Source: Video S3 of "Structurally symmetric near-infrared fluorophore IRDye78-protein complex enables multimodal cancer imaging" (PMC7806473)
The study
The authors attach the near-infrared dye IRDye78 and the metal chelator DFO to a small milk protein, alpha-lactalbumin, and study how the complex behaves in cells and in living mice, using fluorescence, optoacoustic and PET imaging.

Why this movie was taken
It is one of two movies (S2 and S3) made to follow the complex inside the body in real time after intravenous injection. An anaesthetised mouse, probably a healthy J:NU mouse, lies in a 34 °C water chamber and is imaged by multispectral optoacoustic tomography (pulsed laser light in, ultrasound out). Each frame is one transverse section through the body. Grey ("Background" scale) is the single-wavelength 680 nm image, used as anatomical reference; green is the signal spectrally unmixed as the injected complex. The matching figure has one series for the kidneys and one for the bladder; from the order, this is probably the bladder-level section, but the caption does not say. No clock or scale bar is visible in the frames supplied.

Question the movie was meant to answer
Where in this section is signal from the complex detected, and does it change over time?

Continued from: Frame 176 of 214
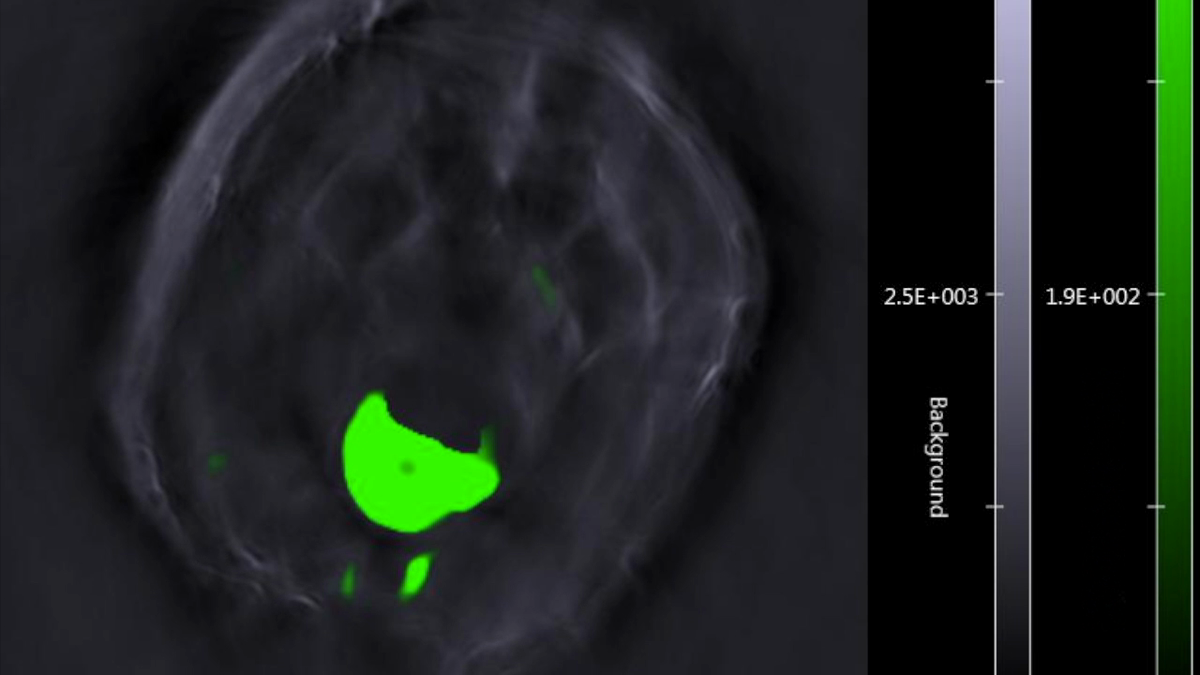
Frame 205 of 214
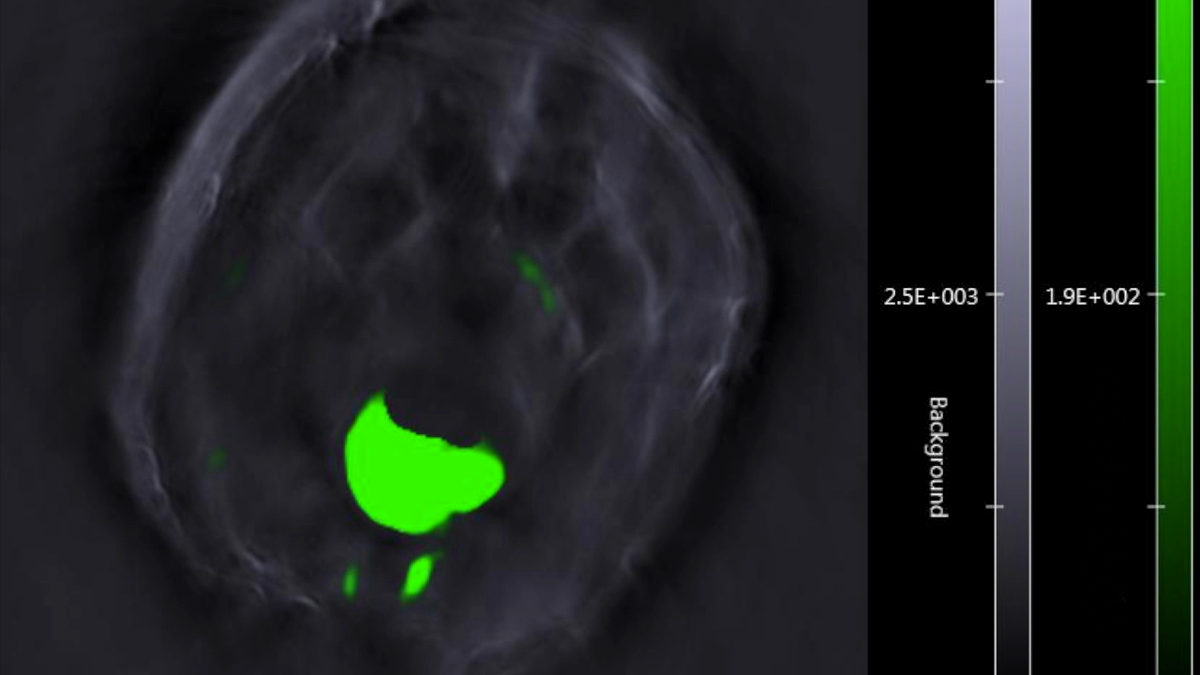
The bladder is still holding its labelled urine, which continues to even out in this section, with little sign of a large new delivery. The central gap closes early and stays closed, so its shrinkage was a lasting change. Dye spreading until unmixing recovers, or a dye-poor pocket filling, both remain possible; saturation hides which.

On the side opposite the peak, the corner of the pool becomes fuller and rounder while the spur above it sinks and fades to a slight fringe. Labelled urine there is probably merging with the layer or diluting into the urine above. The peak keeps its height, and a shallow notch in the surface appears only briefly. The upper lumen remains almost dye-free, so mixing through the whole bladder is still incomplete.

The distant focus that brightened late stays detectable but keeps changing shape and strength. A vessel or gut contents could produce it. The larger streak persists and the smaller one fluctuates, without a shared rise in blood or tissue.

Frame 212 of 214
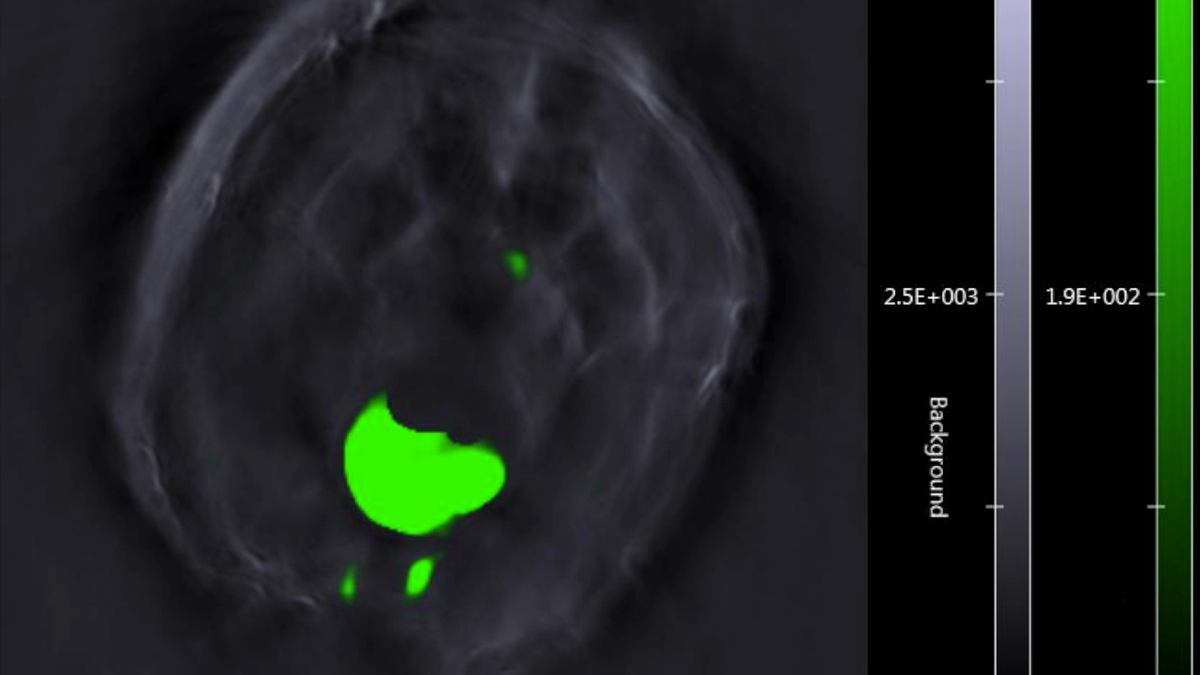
The bladder is retaining its labelled urine, with no visible new delivery, voiding or lasting redistribution over this short interval. The pool keeps its peak, full opposite corner and nearly dye-free urine above. The central gap stays closed. A shallow notch in the surface gains a dim edge only in the latest frame, so it can't yet be read as mixing or inflow.

The distant focus holds as an elongated strand, then abruptly becomes a compact spot while the weak focus near the body wall disappears. Such a sudden change suits unstable unmixing, perhaps with breathing or gut movement, better than dye accumulating in tissue. The larger streak persists and the smaller one fluctuates.

Across the movie, the clearest sustained change is labelled urine appearing and collecting in the bladder, which supports renal excretion. The signal can't distinguish intact complex from dye-bearing fragments, and saturation could hide continuing kidney output.

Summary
The kidneys appear to clear the injected complex, or dye-bearing fragments of it, into the bladder. A protein of about 14 kDa can pass the glomerular filter; in general, proximal tubules recapture much of it and the rest leaves in urine. No clock is shown, so times are frame numbers; each acquired image is held for three or four frames, about 60 images in all. At frame 1 the presumed bladder held no detectable complex. By frame 23 an intense curved band lay inside it, probably recent ureteral boluses. By frame 41 the labelled urine had gathered into a pool on one side, with little gain in labelled area after frame 30, and by frame 55 it spanned the lumen in a nearly level layer. Between frames 73 and 148 its surface tilted, climbing one side wall while a spur on the opposite wall shrank, suggesting inflow or slow circulation. From frames 148 to 212 the opposite corner filled and a central gap closed. The bladder retained its labelled urine, with no visible voiding, and the upper lumen stayed almost dye-free.

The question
The complex's signal is detected mainly inside the presumed bladder, and it clearly changes over time: absent at frame 1, it covers roughly an eighth of the lumen at frame 23, a third at frame 55 and just over half at frame 212, so its spread slows. In the companion kidney movie both kidneys brighten by about frames 12 to 19, before the bladder here, which supports renal excretion if the two series share a time base. Two smaller streaks beyond the pool also appear: the larger persists, and the smaller fluctuates but is brighter on average after frame 141. Their source is uncertain. Other foci come and go without a sustained rise in tissue. The movie answers where and whether signal changes clearly, but the wider biology only partly. Saturation hides concentration, the missing clock prevents rates, the anatomy is inferred, and one section cannot separate new urine from redistribution. The signal also cannot tell intact complex from fragments.

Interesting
Labelled urine stays layered on one side of dye-free urine, probably the ventral side judging from where the kidneys lie in the companion movie, though its relation to gravity is unknown. This could reflect denser urine or inflow along the wall. I am confident of the poor mixing in this section, but not its cause. Turning the mouse during volumetric imaging, and measuring urine density, would test it.

Two streaks lie beyond the pool from frame 26. They could be vessels or reconstruction errors; distal ureters are less likely if this is the ventral side, since ureters generally open dorsally. Confidence in any one is low. Ureteral contrast, a vascular agent and a dye-filled bladder phantom could distinguish them.

Foci on both sides of the bladder at frame 41 are gone or barely detectable at frames 94 and 212. They might be vessels carrying complex that later cleared, but flickering makes unmixing error equally plausible. A distant focus that brightens late also flared around frame 9, before any dye reached the bladder, so its late signal is poor evidence of accumulation. Confidence is low. Doppler-guided vessel mapping, timed blood samples and a vehicle-injected control would test this; chromatography of blood and urine would also show whether the complex stays intact.

